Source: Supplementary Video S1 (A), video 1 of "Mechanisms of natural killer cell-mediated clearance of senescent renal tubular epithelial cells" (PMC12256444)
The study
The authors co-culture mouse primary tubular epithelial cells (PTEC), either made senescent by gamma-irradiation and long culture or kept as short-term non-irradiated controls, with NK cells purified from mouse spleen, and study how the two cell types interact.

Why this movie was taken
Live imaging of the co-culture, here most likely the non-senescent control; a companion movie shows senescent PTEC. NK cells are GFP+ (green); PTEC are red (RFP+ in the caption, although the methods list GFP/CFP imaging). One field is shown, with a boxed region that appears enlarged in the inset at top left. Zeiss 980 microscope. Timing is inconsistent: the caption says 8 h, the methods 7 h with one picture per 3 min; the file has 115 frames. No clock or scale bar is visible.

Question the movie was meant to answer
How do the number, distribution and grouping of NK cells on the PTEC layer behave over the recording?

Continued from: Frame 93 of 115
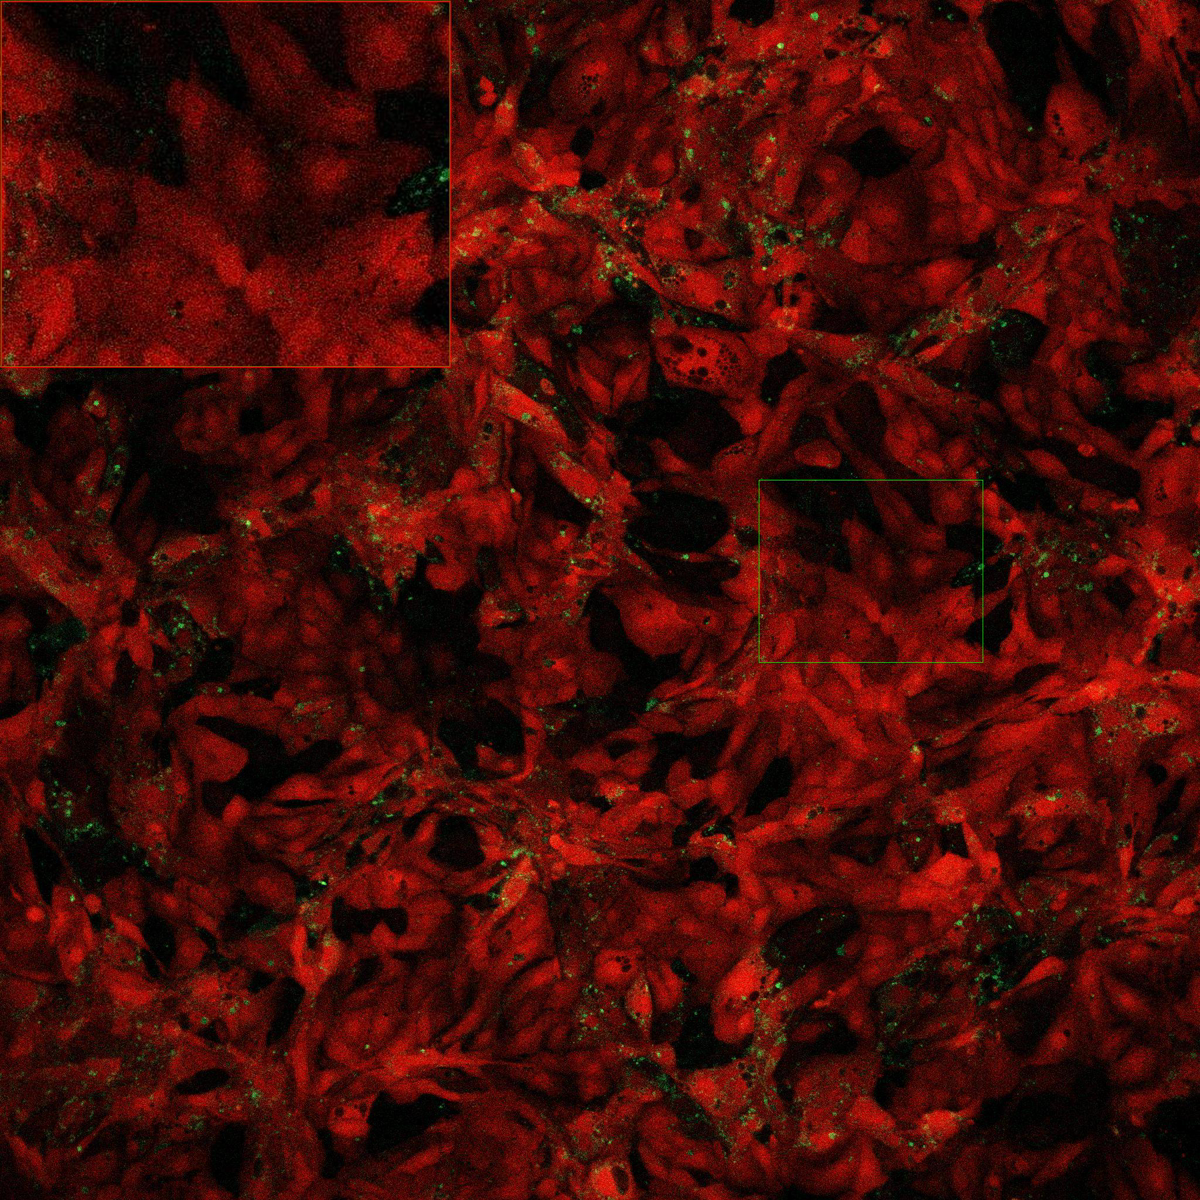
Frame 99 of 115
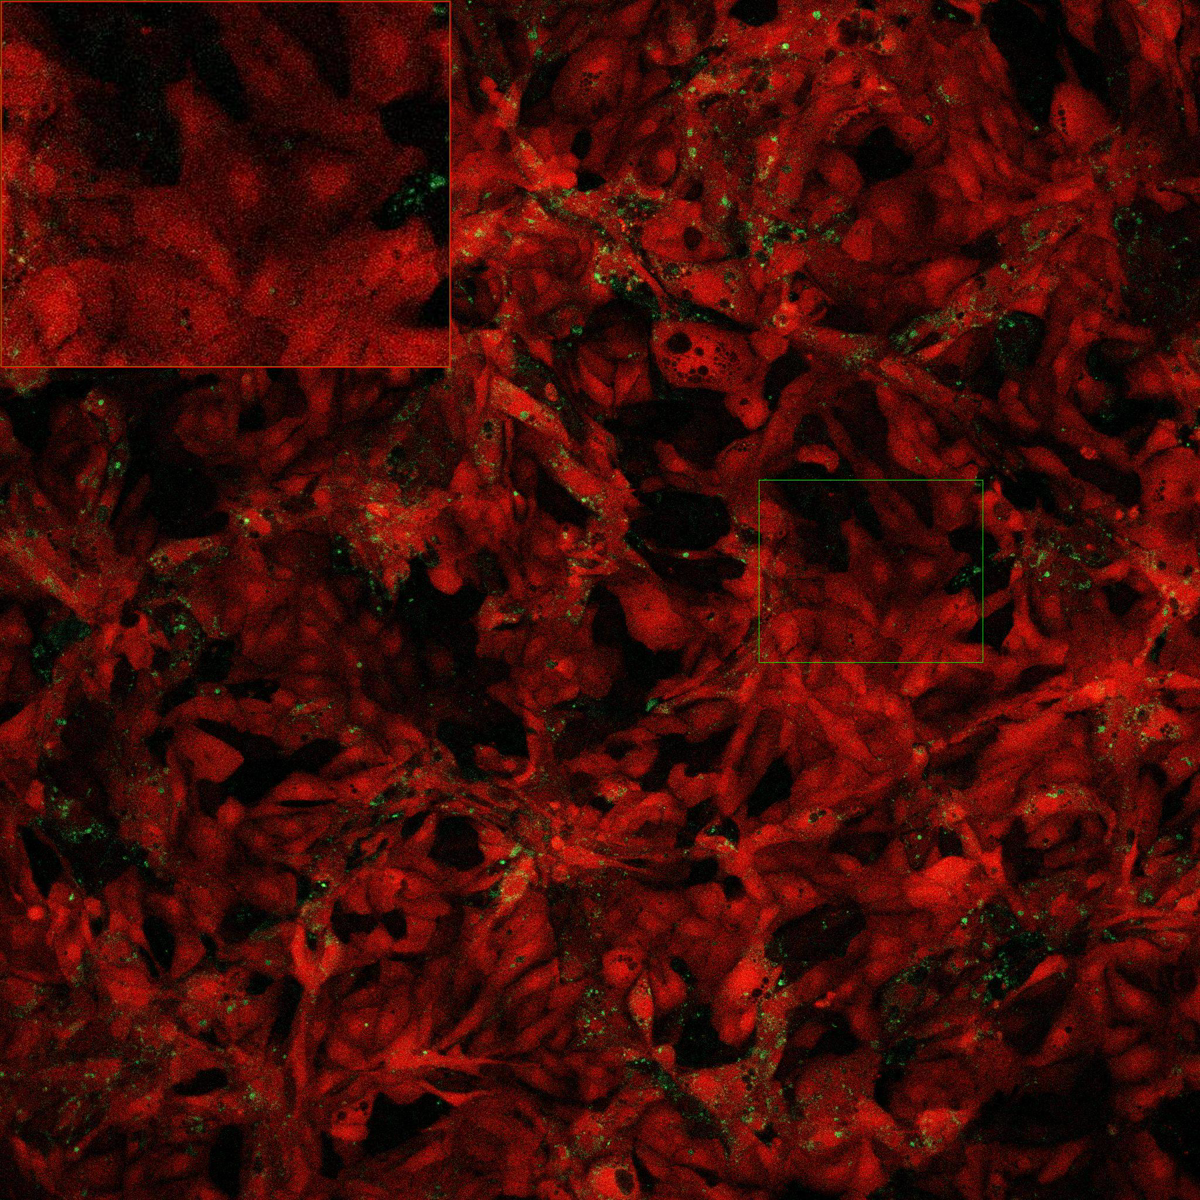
The fused vacuole becomes the dominant compartment of the large vacuolated cell over about 18 minutes, at 3-minute spacing. It enlarges and sharpens into a round vacuole nearly four NK-cell diameters across, beside many smaller ones, inside an intact outline. Its continuous growth from the merged vacuole makes fusion followed by swelling more likely than a changed optical slice. No NK groups re-form on the epithelium.

Just above the box, a compact oval RFP+ body becomes a curved crescent, which suggests a deformable cell or cell fragment rather than rigid debris. Inside the box, the bright diagonal band separates from its neighbour and flattens into a longer cell, while the projection into the gap keeps its slender tip. Beside it, an RFP+ margin draws back slightly from the granular patch, where the granules gather more tightly. Such regrouping fits vesicles within an unlabelled cell, though trapped debris is still possible. With no NK contact visible at these sites, none of this indicates killing.

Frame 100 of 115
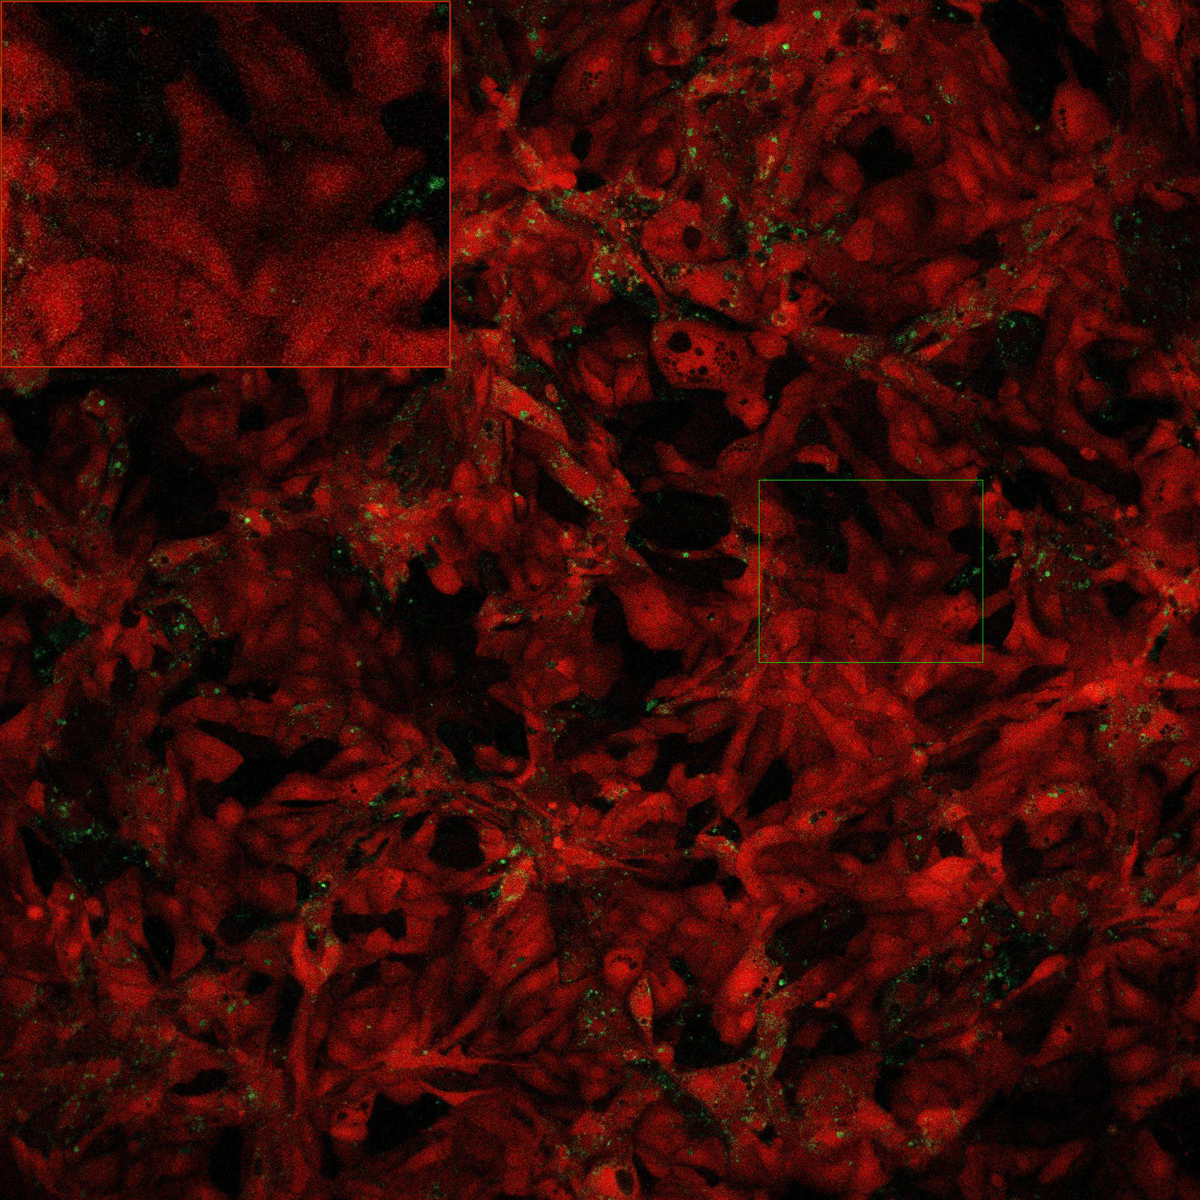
The co-culture shows no clear biological change over this single interval, about 3 minutes by the methods. No NK groups re-form, and the granules beside the box stay in their compact patch, as expected of material held inside a cell or trapped against it.

The whole field dims at once by about an eighth, in GFP as well as RFP and without blurring. Neither epithelial damage nor a focus shift would do that, so it is a brightness change of the recording.

The large vacuolated cell keeps its dominant vacuole, unchanged in size, with smaller ones beside it. That the vacuole looks the same through this brightness step makes the compartment more credible. The crescent-shaped RFP+ body above the box and the projection into the gap also persist, and no epithelial cell visibly rounds up or detaches.

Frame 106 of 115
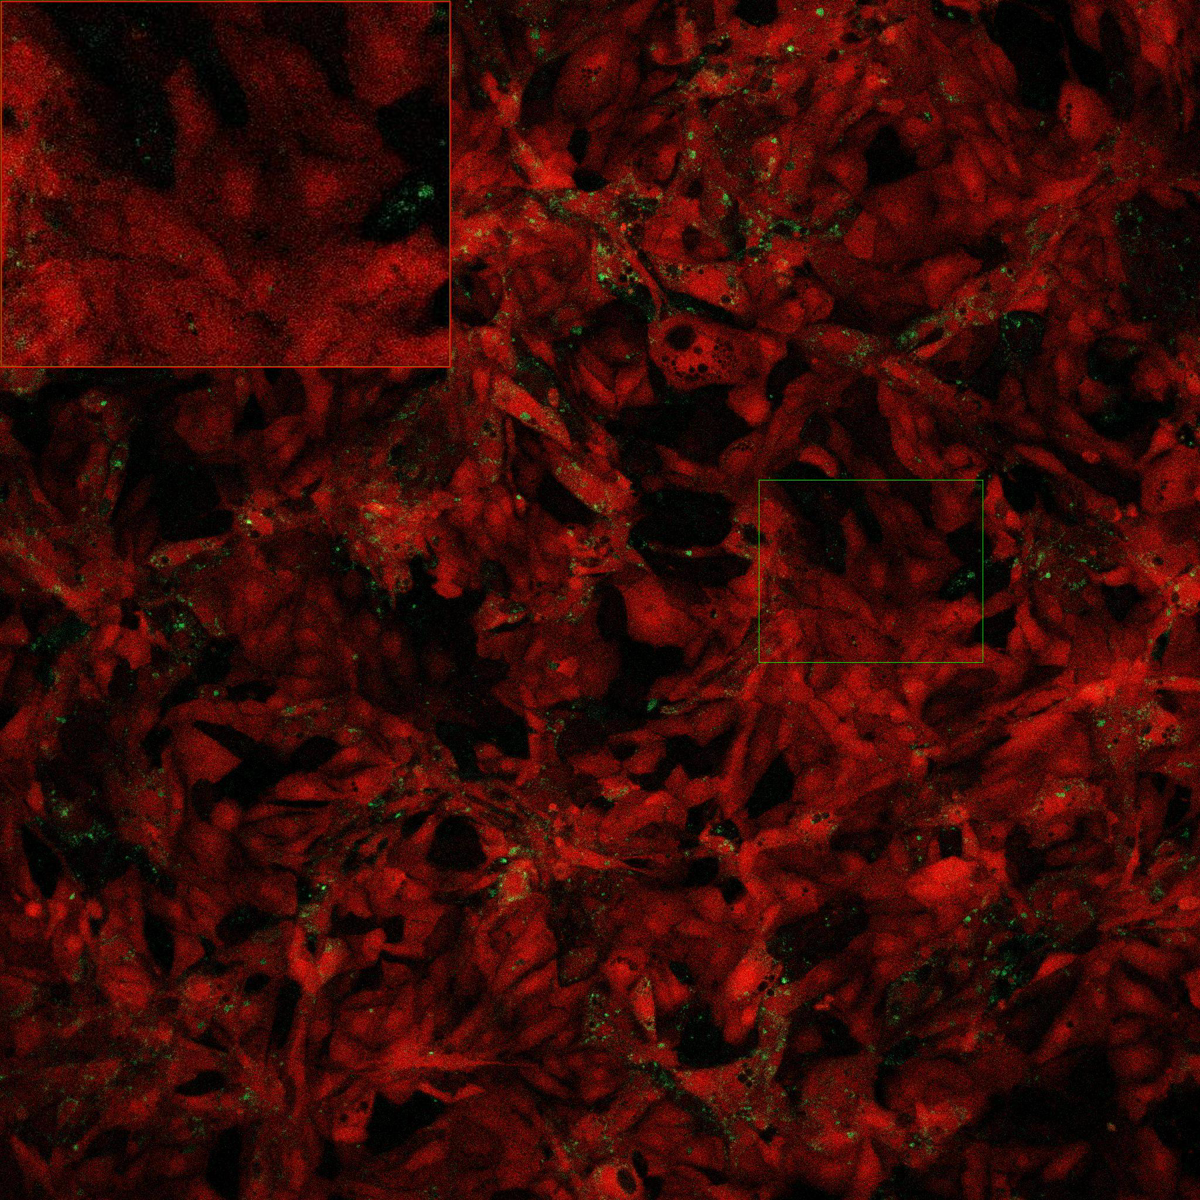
The epithelium continues its slow local remodelling over about 18 minutes, at 3-minute spacing, and no NK groups re-form on it. In the large vacuolated cell the dominant vacuole keeps swelling, to about four and a half NK-cell diameters, while smaller ones regroup beside it. Steady growth at one place confirms a real, long-lived compartment that arose by fusion and is still enlarging, by fluid uptake or further fusion. The RFP+ process joining this cell to its neighbours above becomes thicker and clearer, perhaps as cytoplasm moves into it or more of it enters focus.

In the box, the projection into the gap narrows as the space beside it deepens, probably through actin-driven retraction of thin margins. The granules stay together in a better-defined oval pocket between RFP+ cells, which again fits vesicles inside an unlabelled cell, though trapped debris remains possible. The crescent-shaped RFP+ body above the box persists. No epithelial cell visibly rounds up or detaches, so nothing here suggests killing.

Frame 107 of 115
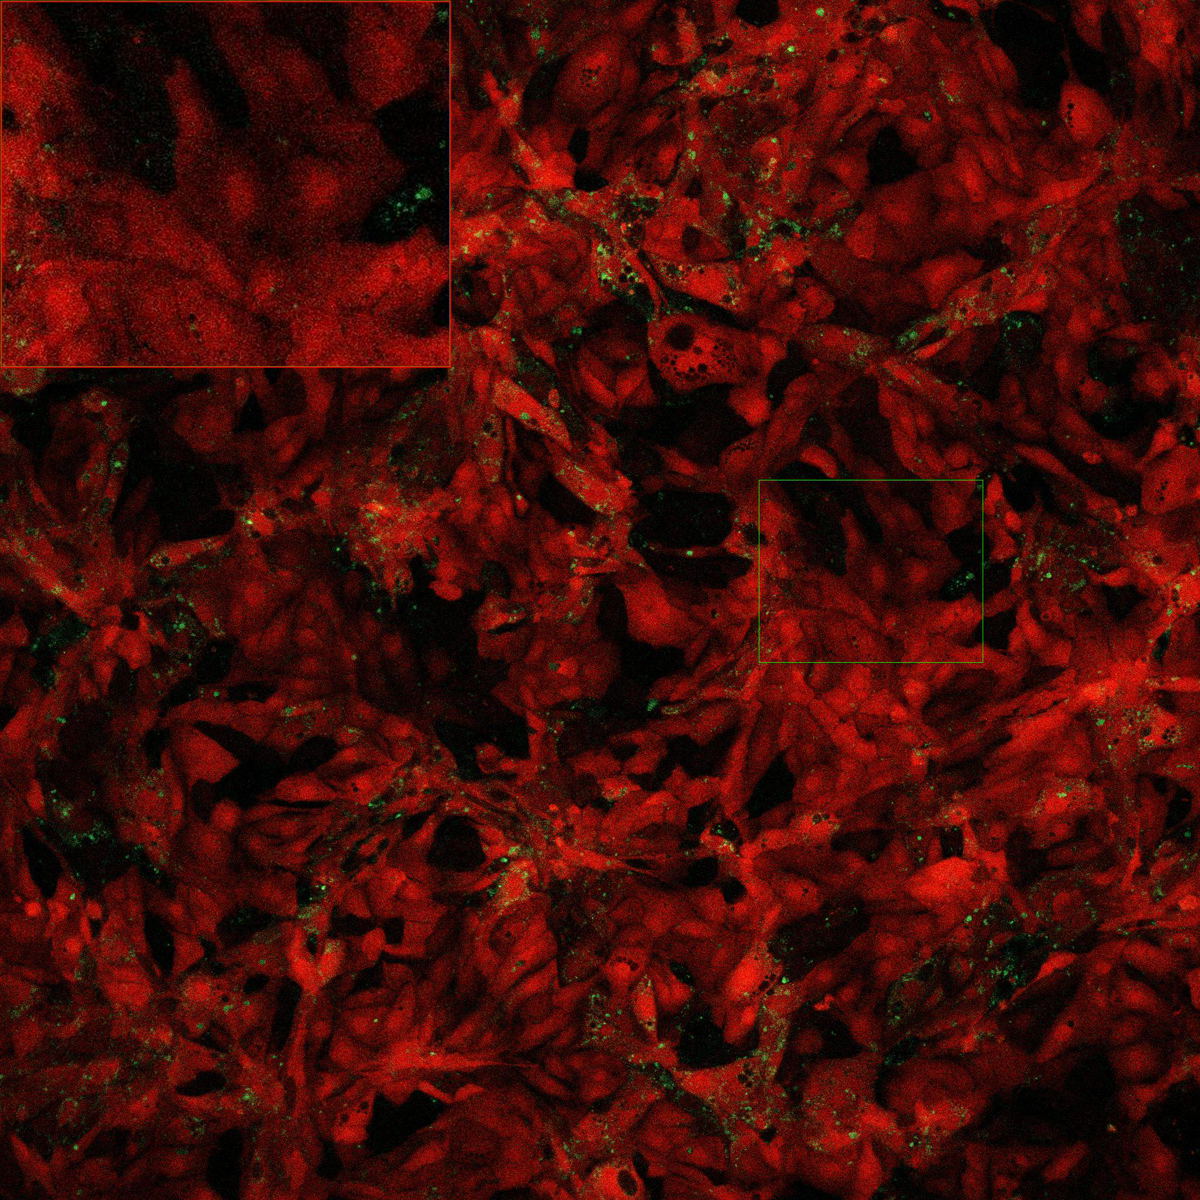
The co-culture shows no clear biological change over this single interval, about 3 minutes by the methods. No NK groups re-form. The granules beside the box regroup only slightly within their oval pocket, as expected of vesicles jostled inside a cell or trapped material.

The whole field brightens at once by about a sixth, in GFP and RFP, without any gain in sharpness. This is a brightness change of the recording, reversing the drop seen at frame 100, and it makes borders and vacuoles easier to see without anything moving. The projection into the boxed gap keeps the narrow shape it had just before, which supports its narrowing as a real change in the cell.

The large vacuolated cell keeps its dominant vacuole and its process to the neighbours above, and the crescent-shaped RFP+ body persists. No epithelial cell visibly rounds up or detaches.

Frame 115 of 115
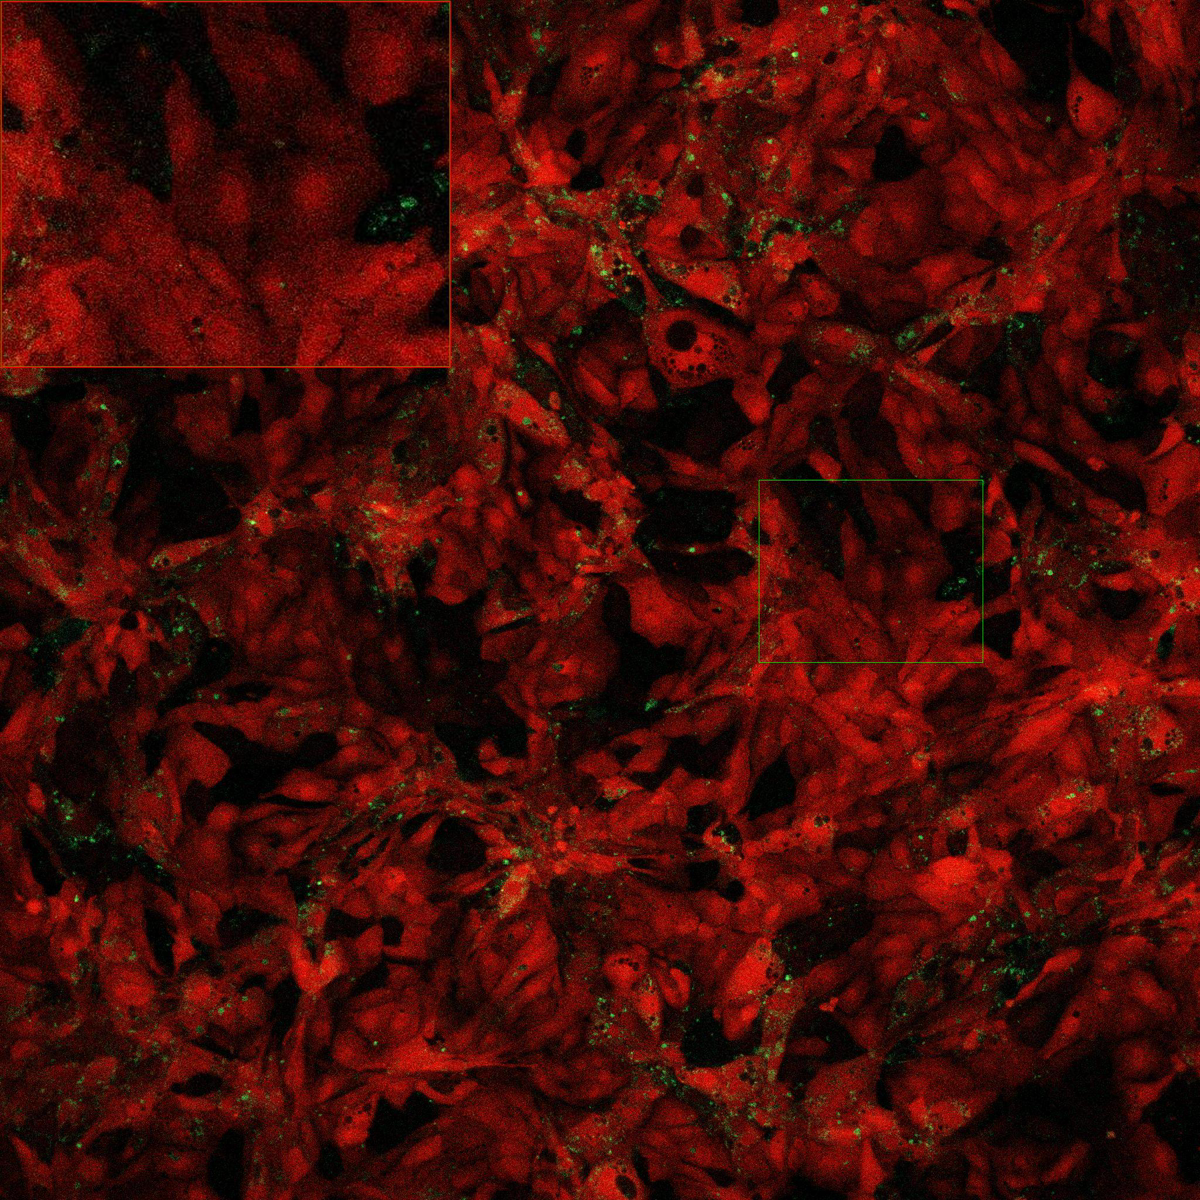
The epithelium ends the recording still remodelling its edges, over about 24 minutes at 3-minute spacing, and NK groups never re-form. In the box, the projection stays narrow and pointed. The space near the granular pocket deepens as RFP+ margins pull back, probably through actin and myosin, while the granules stay confined there. Another slender space becomes clearer beyond the box, and the crescent-shaped body above it looks shorter, by contraction or tilting out of the slice.

The dominant vacuole swells further, to about five NK-cell diameters, roughly twice its width just after fusion, and the cell keeps an intact outline, so this compartment is tolerated for now.

Overall, NK cells began numerous and loosely grouped, were nearly all gone within roughly the first hour and a half, and did not return. Each faded quickly while its neighbours stayed bright, which fits NK death or lifting off better than drifting focus. The epithelium covers about the same area at the end as at the start, but one RFP+ cell rounded up among NK cells. Without a death marker this does not demonstrate killing, and one movie cannot show what target state contributed.

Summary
NK cells survey other cells by brief contact, staying to form a killing synapse only when activating signals outweigh inhibition. Here hundreds of round GFP+ NK cells start scattered singly or in small, loose groups over an incomplete sheet of RFP+ tubular epithelium. At 3 minutes per image (114 intervals, about 5.7 h; about 4.2 minutes if the recording lasted 8 h), they shift locally for the first half hour. About half are gone by 50 minutes (frame 18), nearly nine in ten by 80 minutes (frame 27) and almost all by about 95 minutes (frame 33). They do not return.

The epithelium covers about the same area throughout and keeps extending and retracting its edges, probably through actin and myosin. One large vacuolated cell survives, moves roughly eight to ten NK-cell diameters and builds one giant vacuole. Each NK cell fades quickly while neighbours stay bright and the epithelium stays sharp, so NK death with leakage of GFP, or lifting off, fits better than bleaching or focus drift. One epithelial cell rounds up among NK cells, but killing is not demonstrated.

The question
The movie answers this partly. NK cells are numerous and spread over both epithelium and gaps at frame 1, with a boxed group of roughly 15–20. That group loosens and rearranges (frames 4–12), falls to one or two cells by frame 27 and is soon gone. Another group, below the box, holds together longer around one RFP+ cell (to about frame 24). NK cells disappear about equally fast over epithelium and gaps. No groups re-form through frame 115, so grouping is early and transient.

The fall in visible NK cells is clear; its cause is not, because a single plane without a viability dye cannot separate death from detachment. Granular signal also makes exact late counts unreliable. In the companion movie many round NK cells are still visible hours later, gathered on some RFP+ cells. Its epithelium is far sparser and neither movie is labelled, so the difference cannot be assigned to senescence alone. In a study of human cells, resting NK cells formed fewer and shorter contacts than IL-2-activated ones (PMC3945532), so the NK cells' own state may also matter.

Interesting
First, NK cells keep almost full brightness, then fade where they lie within about two images (most between frames 10 and 30). Membrane failure with GFP loss could do this, or sudden lifting from the plane. Confidence in the pattern is high, in its cause moderate to low. A viability dye and Z-stacks would separate them.

Second, an elongated epithelial cell below the box rounds up inside an arc of about a dozen NK cells (frames 14–20), shrinks, and becomes a small granular remnant between neighbours (frames 60–72). This could be an NK kill followed by engulfment, or unrelated retraction; confidence is low from one case. A caspase or membrane-integrity reporter would test it.

Third, two vacuoles in the large vacuolated cell fuse (frames 88–90), and the product doubles in width by frame 115 while the cell stays intact. Fusion and swelling are well supported; their endolysosomal nature is a guess that LAMP1 and a fluid-phase dextran would test. Fixed granular patches that persist after NK loss, perhaps autofluorescent lysosomes or engulfed NK debris, need NK-free controls.

